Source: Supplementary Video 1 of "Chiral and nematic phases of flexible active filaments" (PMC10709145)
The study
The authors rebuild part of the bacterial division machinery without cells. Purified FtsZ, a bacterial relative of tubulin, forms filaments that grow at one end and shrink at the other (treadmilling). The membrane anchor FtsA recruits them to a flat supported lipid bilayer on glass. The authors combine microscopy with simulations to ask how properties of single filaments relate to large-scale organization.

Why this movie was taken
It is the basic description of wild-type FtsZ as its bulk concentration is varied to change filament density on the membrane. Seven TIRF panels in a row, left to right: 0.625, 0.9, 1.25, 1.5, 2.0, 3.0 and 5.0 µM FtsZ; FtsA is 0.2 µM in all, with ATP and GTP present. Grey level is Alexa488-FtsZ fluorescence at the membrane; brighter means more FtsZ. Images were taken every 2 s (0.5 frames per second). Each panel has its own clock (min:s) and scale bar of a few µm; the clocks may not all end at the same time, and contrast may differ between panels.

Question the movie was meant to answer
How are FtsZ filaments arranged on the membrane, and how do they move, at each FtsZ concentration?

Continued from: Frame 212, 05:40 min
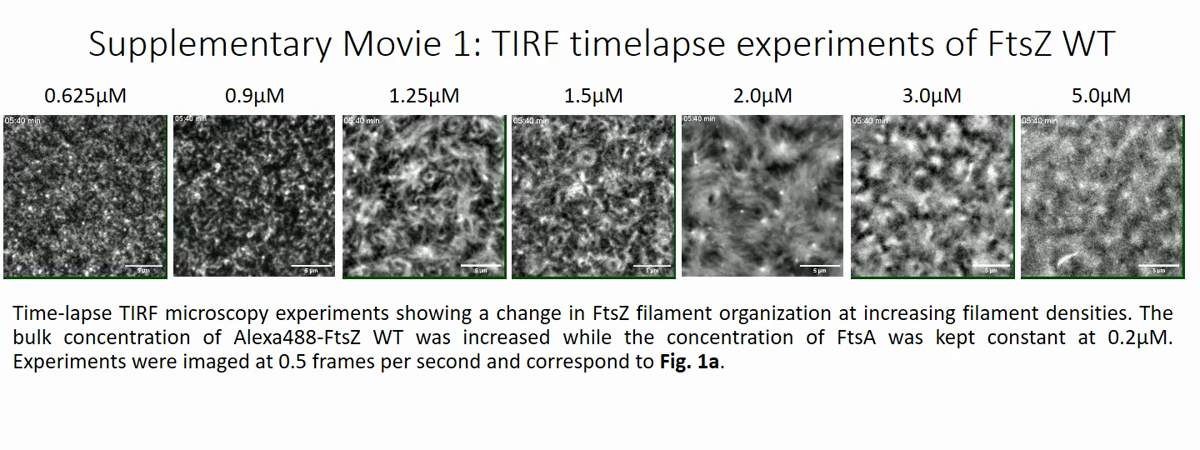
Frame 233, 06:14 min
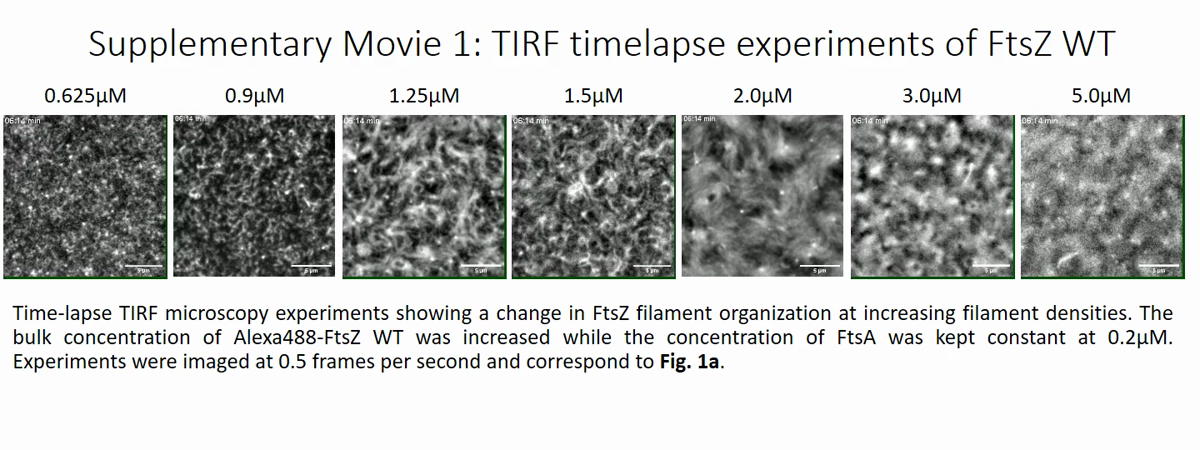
At 0.9 µM FtsZ spreads again from separate arcs and spots into a finer, more even web. From about 05:58 thin, curved filaments fill much of the sparse background, and by 06:14 many touch or branch. This third swing toward connection suggests that the density lies near the point where encounters can just link filaments. The tiny ring at one fixed site dims after about 05:58, and loops at another site become prominent around 06:08 before weakening, so fixed sites gain and lose filaments while the web changes around them.

At 1.25 µM the central ring breaks up from about 06:00, giving way to crossing strands. Near one edge a rounded, largely filled FtsZ assembly stands out from about 05:54 and stays, perhaps a loop that captured filaments inside it. At 1.5 µM the ring that had lasted more than four minutes finally loses its outline, so even long-lived rings are not permanent.

FtsZ keeps its streams at 2.0 µM, speckles at 0.625 µM and patches at 3.0 and 5.0 µM, while the rod at 3.0 µM, now close to 3 µm long, keeps extending.

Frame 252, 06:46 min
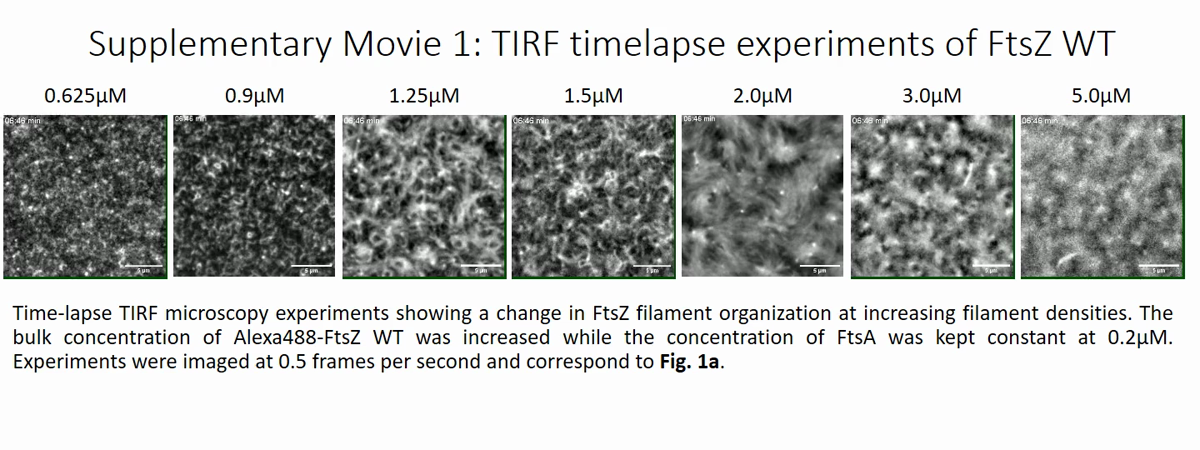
At 0.9 µM FtsZ again gathers from the fine web into small closed loops. The web is still broadly connected at 06:24. A compact loop then brightens around 06:30 and shows a hollow centre by 06:46, while a second ring emerges from around 06:36 and stays in place to the end. Both lie at sites that held spots or tiny rings in the first minutes. FtsZ therefore does not close loops at random only: some feature of the membrane, or a small stable aggregate, seems to catch filaments there repeatedly, while freely formed loops elsewhere come and go.

At 1.25 µM FtsZ shifts from crossing strands toward rounded mesh, and the rounded, mostly filled assembly near one edge keeps its place throughout, outlasting its neighbours. At 2.0 µM the streams hold their course, with finer filaments clearer by 06:46.

At 3.0 µM the rod grows past 3 µm by extending its free end, at roughly 10 nm per second, several times slower than FtsZ moves around rings. FtsZ at 0.625, 1.5 and 5.0 µM keeps its organization, including the rod at 5.0 µM.

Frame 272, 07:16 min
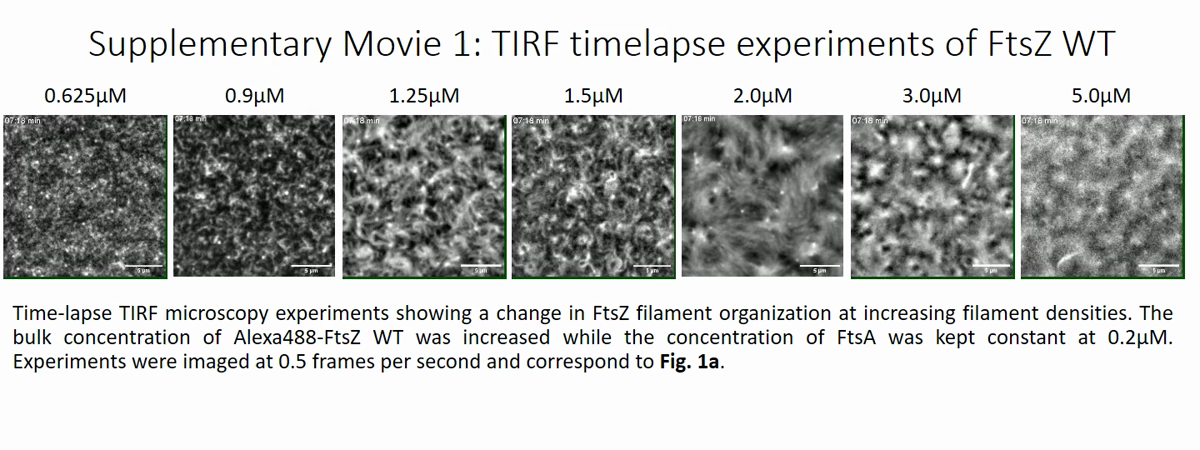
At 1.25 µM FtsZ keeps one rounded, mostly filled assembly in place while the mesh around it changes. This assembly is still distinct at 07:18, nearly a minute and a half after it stood out, so it has outlasted most of the open rings nearby. Probably filaments captured inside the loop follow one another and resupply it, although a less dynamic aggregate remains possible. Around it, FtsZ-poor gaps become darker and larger by 07:14-07:18, with curved bundles running along their edges.

At 0.9 µM FtsZ loosens from its two tiny rings. Those seen at 06:46 remain recognisable at 06:50 but lose definition by about 06:56. Wavy strands link locally around 07:02-07:06, then give way to shorter arcs and spots, a weaker repeat of the earlier transient linking.

At 1.5 µM rounded loops, including a swirl-like assembly, stand out more by 07:18. At 2.0 µM streams still bend around the small FtsZ-poor core and the oval gap beside it. At 3.0 µM the rod keeps lengthening from one end. FtsZ at 0.625 and 5.0 µM keeps its organization.

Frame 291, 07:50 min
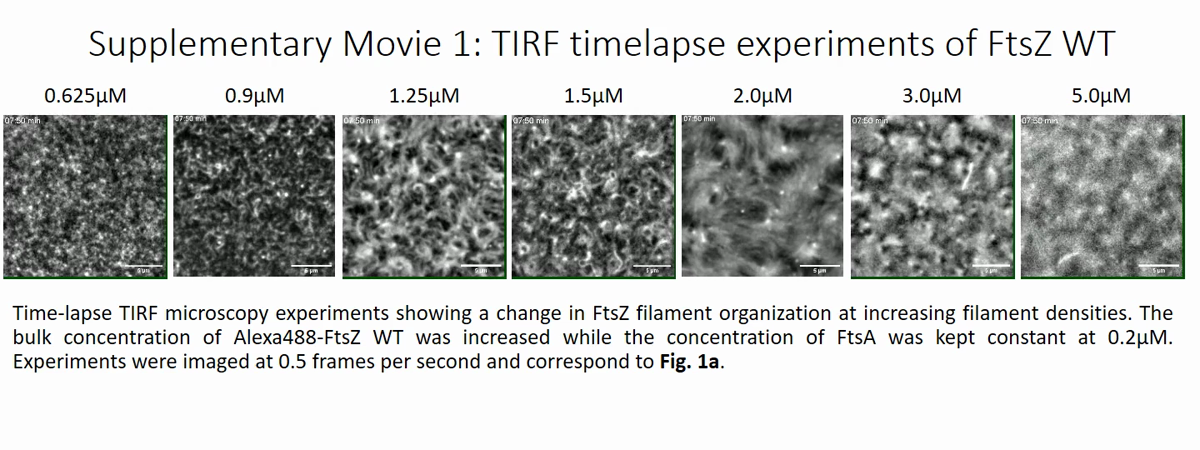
At 1.25 and 1.5 µM FtsZ draws more of its filaments into curved bundles around FtsZ-poor centres. At 1.25 µM rounded loops and open gaps become crisper from about 07:40, while the mostly filled assembly stays bright at its site but changes shape, as a dynamic swirl would. At 1.5 µM hooked arcs and near-closed rings also sharpen. Probably, curved treadmilling filaments follow their own tails and recruit neighbours.

At 0.9 µM a compact loop brightens around 07:34 at one of the fixed sites, shows a hollow centre by 07:40-07:44 and persists to 07:50, while an older spot nearby dwindles and a fine web spreads around both.

At 2.0 µM the oval FtsZ-poor area that has been deepening for minutes is now broad, and streams curve around it and around the swirl's core, perhaps because aligned filaments resist turning into these gaps. FtsZ at 0.625 µM stays speckled and forms no network. At 3.0 µM the rod reaches nearly 4 µm among patches that hardly move. It has one fixed and one growing end and resembles the rod at 5.0 µM, so both are probably stable bundles that recruit FtsZ.

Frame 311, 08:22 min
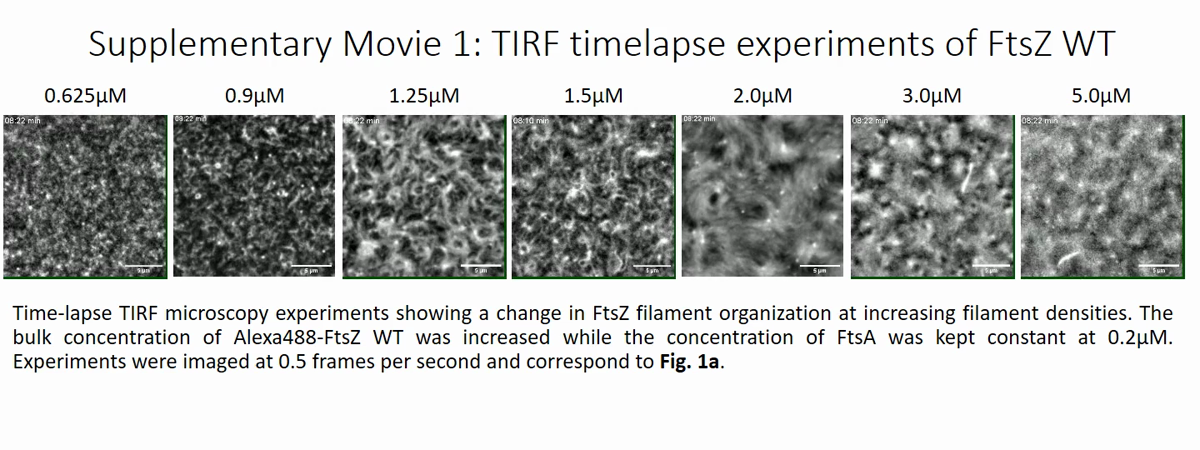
At 1.25 µM FtsZ lets several rings hold their paths while the bundles between them lengthen. A hollow ring near one edge, visible since about 07:44, and another deeper in the web are still in place at 08:22, whereas the ring conspicuous at 07:50-07:54 loses its outline. Around the ring near the edge FtsZ travels counterclockwise at roughly 40 nm per second, the same sense as in earlier rings on this membrane. That shared handedness fits filaments with a fixed intrinsic curvature and polarity rather than chance loops. An elongated FtsZ-poor gap opens around 08:02 and narrows as strands extend beside it. Loops and streaming bundles therefore coexist, probably because treadmilling filaments either curve back on themselves or are guided by neighbours.

At 0.9 µM a long, wavy strand forms by 08:02-08:06 and breaks into shorter pieces by 08:10, another brief link, while the compact loop noted earlier keeps its site.

At 2.0 µM the swirl's core widens and darkens, and the oval gap beside it remains, so streams curve around two lasting gaps. At 1.5 µM rounded loops persist to 08:10, where that recording stops. At 3.0 µM the rod is about 4 µm long and still growing. FtsZ at 0.625 and 5.0 µM keeps its organization.

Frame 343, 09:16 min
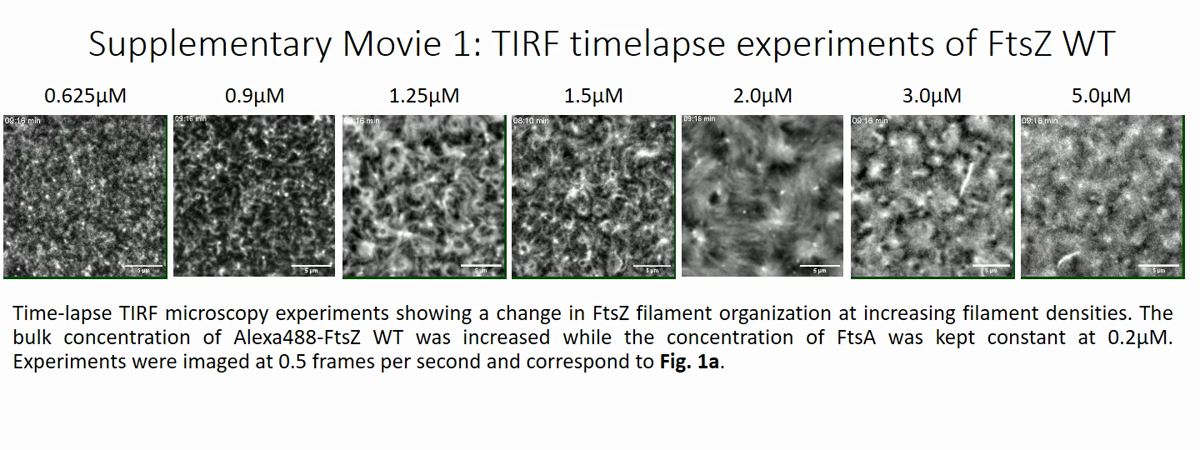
At 1.25 µM FtsZ keeps several closed paths turning while the strands between them change. The hollow ring near the edge, visible since about 07:44, is still closed at 09:16, about 90 s later, and FtsZ has circulated along it counterclockwise at 30-45 nm per second, so its filaments have been replaced along the same path. A smaller ring deeper in the web, closed by about 08:22, circulates in the same sense until it fills in near 09:16, and further rings, including a small one closed by about 08:45, sharpen. Around 08:40-08:48 broader curved bundles wrap around an FtsZ-poor centre nearby. An elongated gap elsewhere stays dark until about 09:08, then is partly bridged.

At 0.9 µM the compact loop is still prominent at 08:30 and dims by 08:40. By 09:16 FtsZ forms its most linked web so far, another swing toward connection.

At 2.0 µM the swirl's core is at its widest, about 1.2 µm², with FtsZ drifting clockwise around it, and the oval gap beside it stays open. At 3.0 µM the rod nears 5 µm, growing at one end; the rod at 5.0 µM keeps its place and is slightly longer. FtsZ at 0.625 µM keeps its organization.

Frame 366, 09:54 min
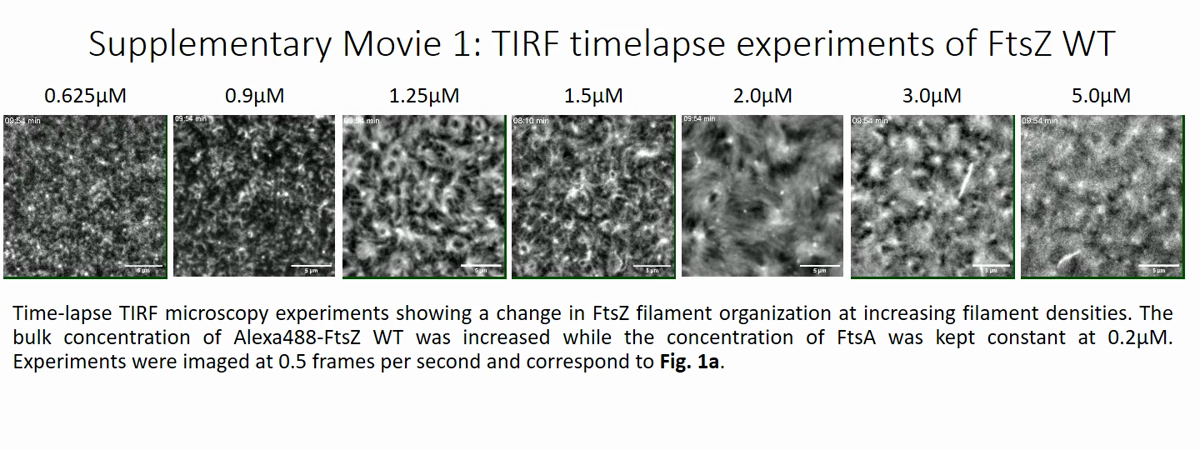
At 1.25 µM FtsZ holds several closed rings at once while the strands between them are replaced. The ring near the edge and another deeper in the web keep FtsZ-poor centres from 09:16 to 09:54, and two near the opposite edge have crisp hollow centres by about 09:36 and stay in place, while strands that crossed the middle of the web lose definition. Rings therefore need not close and open together. Several of them circulate counterclockwise at about 20-30 nm per second, so each probably survives because filaments on its path are replaced as fast as they are lost.

At 0.9 µM the linked web breaks into finer, shorter filaments by about 09:28-09:40, then gathers into uneven clusters and spots by 09:54, so its links are again brief.

At 2.0 µM the swirl's core becomes somewhat smaller after about 09:36 but stays open, with streams circling it clockwise and bending around the oval gap beside it. At 3.0 µM the rod reaches about 5 µm and a second, short rod appears at about 09:40, so the first was not a single accident. FtsZ at 0.625 µM and the patches at 3.0 and 5.0 µM keep their organization.

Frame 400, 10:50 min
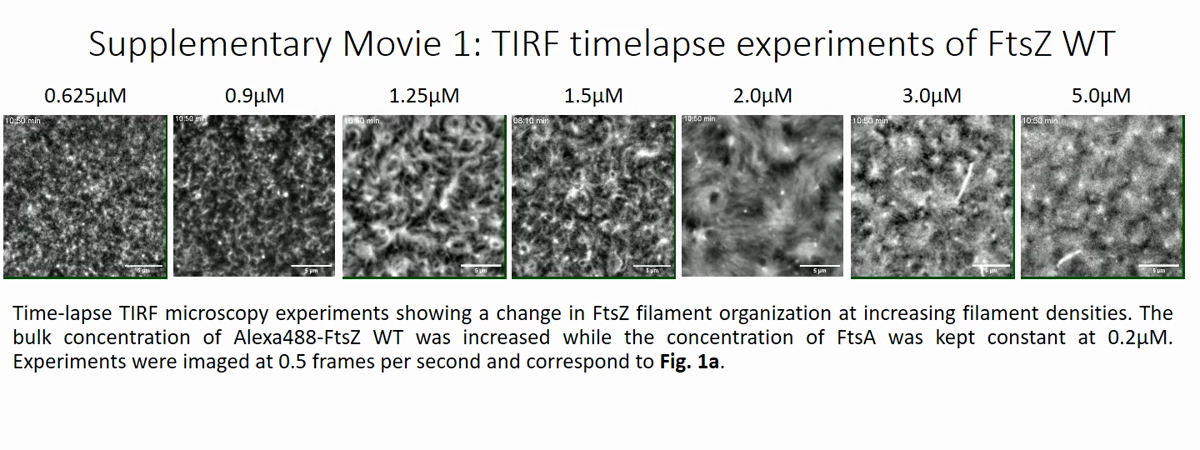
At 1.25 µM FtsZ lets loops and extended bundles grow side by side. The small ring closed since about 08:45 keeps its clear FtsZ-poor centre to 10:50, now at the tip of a branching bundle, and a larger ring deeper in the web also stays closed while strands around both are replaced. FtsZ moves counterclockwise in both, at about 25-40 nm per second. A long bundle thickens between them by about 10:28-10:50, and strands across the web run more parallel than before. The rounded, filled assembly near the small ring still holds its site, now nearly five minutes after it first stood out. Probably bundles and rings draw on the same treadmilling filaments, but exchange between them is not resolved.

At 0.9 µM FtsZ leaves its uneven clusters for linked arcs and tiny loops by about 10:12-10:22, then forms a finer, more even web by 10:50, again without lasting order.

At 2.0 µM streams still wind clockwise around the open core. FtsZ stays speckled at 0.625 µM and patchy at 3.0 and 5.0 µM, while the long rod at 3.0 µM grows past 5 µm, the second rod becomes distinct, and the rod at 5.0 µM also lengthens.

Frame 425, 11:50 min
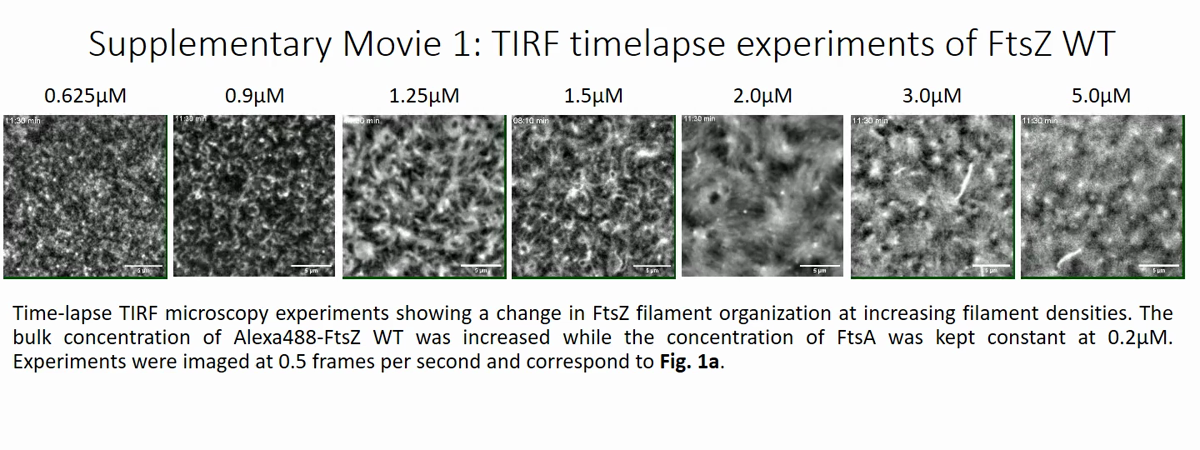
At 1.25 µM FtsZ keeps its smaller closed paths while larger ones open. A hollow ring near the edge and a small one deeper in the web hold their places from 10:50 until the panel clock reads 11:30; the small ring has then been closed for over two and a half minutes. The wider loop between them, along which FtsZ still travels counterclockwise, opens only near the end, and the ring at the opposite edge breaks up from about 11:07. Perhaps tight loops hold because they match the filaments' preferred curvature. The rounded, filled assembly beside the small ring keeps its place.

At 0.9 µM FtsZ leaves its fine web for brighter, separate arcs and clumps, and an FtsZ-poor patch opens by 11:30, so links again fail to last.

At 2.0 µM streams wind around the small core, which stays sharp throughout. At 3.0 µM the rod is now well over 5 µm long and gently bent; its first end has not moved since about 04:00 while the other has advanced at roughly 10 nm per second, which suggests a flexible bundle that adds FtsZ at one end. At 5.0 µM the rod has grown to about 3.5 µm among persistent patches. FtsZ stays speckled at 0.625 µM.

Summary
FtsZ forms polar filaments that treadmill using GTP. FtsA holds them on the membrane, where they meet, curve and align. With FtsA fixed, each FtsZ concentration kept its own organization, set by the first frame (00:00), while its filaments kept remodelling, more slowly at higher density.

At 0.625 µM FtsZ stayed speckled. At 0.9 µM it formed short arcs replaced within about 20 s, webs that linked briefly (05:28, 06:14, 09:16), and tiny rings that returned to the same few fixed sites. At 1.25 µM it swung between rounded loops (02:40, 07:50) and longer bundles (03:10, 10:50); several rings lasted from 40 s to over two minutes while FtsZ circulated along them. At 1.5 µM a mesh with loops persisted until that recording stopped at 08:10; one ring lasted over four minutes. At 2.0 µM broad streams lasted throughout, winding around a lasting FtsZ-poor core. At 3.0 and 5.0 µM patches hardly moved, while rods grew. Crowding probably shifts filaments from curving alone to following neighbours.

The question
The movie answers most of it. Arrangement is clear up to 2.0 µM: speckles (0.625), separate arcs and small rings (0.9), a mesh with loops and bundles (1.25 and 1.5), then aligned streams and a swirl (2.0). At 3.0 and 5.0 µM filaments are not resolved, so "patchy" is as far as the evidence goes. Movement is directional where rings are clear. At 1.25 µM nine of eleven lasting rings turned counterclockwise at about 15-45 nm per second and the other two showed no clear rotation; at 1.5 µM the turning rings, and at 2.0 µM the swirl, went clockwise. These speeds match FtsZ treadmilling elsewhere (15-50 nm per second, PMC11473364; rings at 34, PMC5979038). One sense per membrane fits chiral filaments; the opposite senses may only mean a mirrored image. Speed at 0.625 and 0.9 µM, and travel within straight streams, were not resolved. Differing contrast prevents ranking density by brightness.

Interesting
1. FtsZ lost visible streams above 2.0 µM. Dense filaments may hide order: high-speed AFM in the same study shows tightly packed, parallel filaments with defects at high density. FtsA may also become limiting. The pattern change is clear; its cause is uncertain. Raising FtsA with FtsZ, sparse labelling and super-resolution imaging would test this.

2. At 2.0 µM a small FtsZ-poor core stayed open from 00:00 to 11:30, varying between about 0.5 and 1.3 µm², with FtsZ drifting clockwise around it. It is probably the centre of a swirl, though a membrane flaw that binds FtsA poorly could pin it. Imaging labelled lipid and FtsA would separate these.

3. FtsZ rods grew slowly at the two highest concentrations. One at 3.0 µM appeared at about 04:00 and extended from one end at roughly 10 nm per second to over 5 µm; another followed at about 09:40, and one at 5.0 µM grew from about 2 to 3.5 µm. They may be laterally bonded bundles that gain FtsZ but do not shrink. Growth is certain, their nature is not. Photobleaching and electron microscopy would help.

